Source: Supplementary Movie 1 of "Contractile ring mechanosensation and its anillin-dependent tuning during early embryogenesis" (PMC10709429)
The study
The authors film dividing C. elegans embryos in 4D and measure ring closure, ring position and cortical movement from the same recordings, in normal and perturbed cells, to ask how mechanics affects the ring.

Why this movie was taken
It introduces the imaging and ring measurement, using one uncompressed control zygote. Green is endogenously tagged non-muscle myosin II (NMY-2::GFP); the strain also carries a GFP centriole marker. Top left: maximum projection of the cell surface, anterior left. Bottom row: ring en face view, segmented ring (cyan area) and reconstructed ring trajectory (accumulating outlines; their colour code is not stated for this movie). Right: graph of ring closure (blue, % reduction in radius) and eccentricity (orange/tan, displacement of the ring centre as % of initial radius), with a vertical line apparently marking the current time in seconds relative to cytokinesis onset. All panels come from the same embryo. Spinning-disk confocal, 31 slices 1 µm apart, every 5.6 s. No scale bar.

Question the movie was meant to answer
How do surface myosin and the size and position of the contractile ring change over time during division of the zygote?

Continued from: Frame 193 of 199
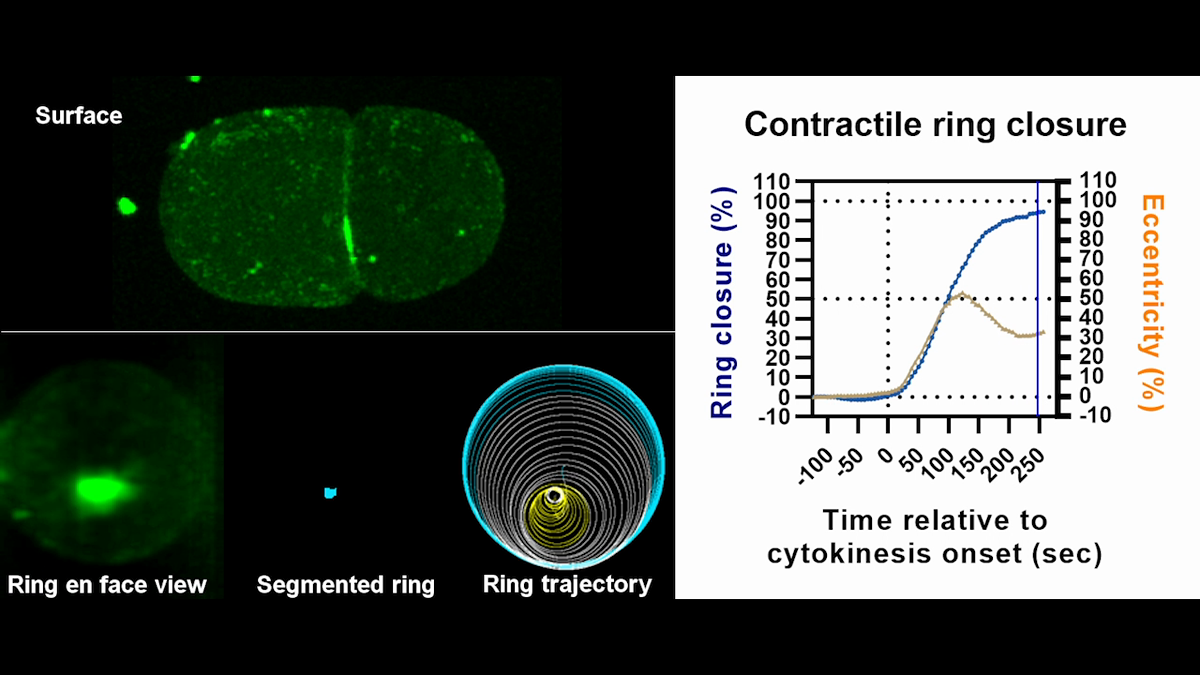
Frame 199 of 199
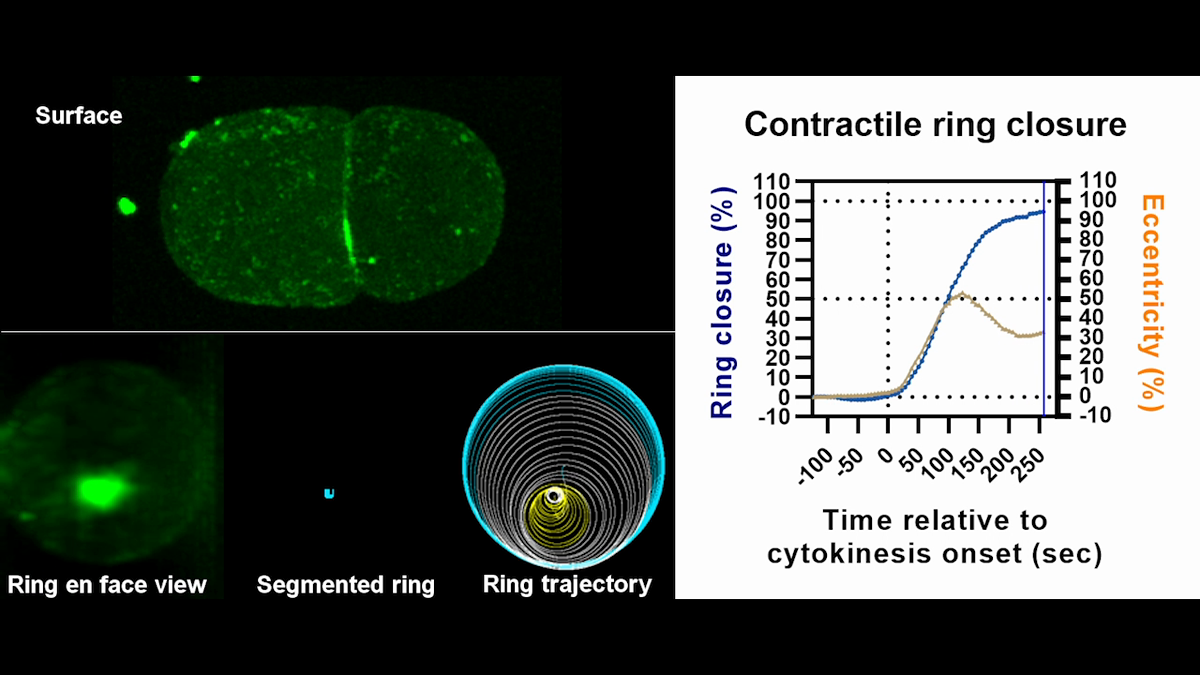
The ring has essentially stalled as a tiny, myosin-dense remnant, and the recording ends before complete closure is measured. Over the last 11 s or so, closure stays near 94–95% and eccentricity in the low thirties. End-on, myosin remains one compact mass, and its streak on the AB–P1 boundary barely changes. The remnant has probably closed around the midzone and is becoming the midbody, but without a midzone or membrane marker this is a guess, as is any tie to abscission.

Myosin patches increase a little further on both daughters and remain denser and coarser on AB, mainly along its lateral margins. This continues the cortical rebuilding already under way. The lasting difference between AB and P1 may reflect unequal inheritance of contractile regulators.

Across the division, myosin first condensed at the equator in a cortex sliding anteriorly, then flow converged and one side ingressed while the other lagged. The leader halted and the laggard's later catch-up recovered only part of the displacement, so the ring finishes off-centre.

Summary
The zygote divides by clearing myosin from its polarity domains, rebuilding it at the equator and constricting that network into a ring. About two minutes before cytokinesis onset, myosin fills the anterior cap. The cap fades over roughly 35 s, and by about −70 s coarse patches form an equatorial band. From about −85 s the whole cortex slides anteriorly, faster behind the band than ahead of it, and the band starts to compact by −20 s while the flanking cortex thins.

Around onset the flow turns to converge on the equator, fastest on one side, where myosin condenses into a dense line by about 30 s. This leading edge does nearly all the travelling until closure reaches about 50% at 97 s, with eccentricity about equal. Eccentricity peaks just above 50% near 120–125 s, then falls as the lagging cortex is drawn in. The leading edge halts at about 135–140 s, with closure at 72–75%, probably because it meets the spindle midzone, which is unlabelled. By 197 s closure is about 90% and slowing. At about 258 s it is near 95% and eccentricity in the low thirties, leaving an off-centre, myosin-dense remnant between AB and P1. Abscission is not shown.

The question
Surface myosin is first an anterior cap (frame 1), is replaced by an equatorial band (frame 54), then forms a dense leading line with loose patches on the lagging side (frame 115). It later shrinks to a short streak on the AB–P1 boundary (frames 167 and 199) while patches return to both daughters. Ring size stays almost constant until onset, falls fast to about half its radius by frame 115, then slows in the last quarter. The ring shifts toward the lagging side and recovers only partly.

The movie answers clearly for ring size and position in this embryo, though the last few percent are weakly resolved. It answers only partly for myosin, whose graph is not given and whose ring signal nearly saturates. It does not test cause.

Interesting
First, cap myosin fades while the cortex moves only 1–2% of cell length, and new patches appear about a seventh of the cell length behind it. Myosin is therefore probably released and recruited anew rather than carried there by flow, which starts later and runs the other way. I am fairly confident; photoconverting cap myosin or tracking single molecules would settle it.

Second, the edges exchange roles: the leading edge stops while the lagging edge closes. It stops close to the ring size at which midzone contact is reported [PMC6063732], so the midzone may block the leader, or the lagging arc may compact late and begin to pull. The exchange is clear, its cause uncertain. Imaging ring and midzone together, weakening the midzone by SPD-1 depletion, and laser-cutting each arc would help.

Third, AB keeps some myosin patches through constriction while P1 is nearly cleared, and late patches return on both but stay denser on AB. The daughters may inherit unequal RhoA regulators or differ in cell-cycle timing. Confidence is moderate for the pattern and low for the cause, from one projected embryo; measuring myosin and a RhoA biosensor in both daughters, with and without PAR disruption, would test this.

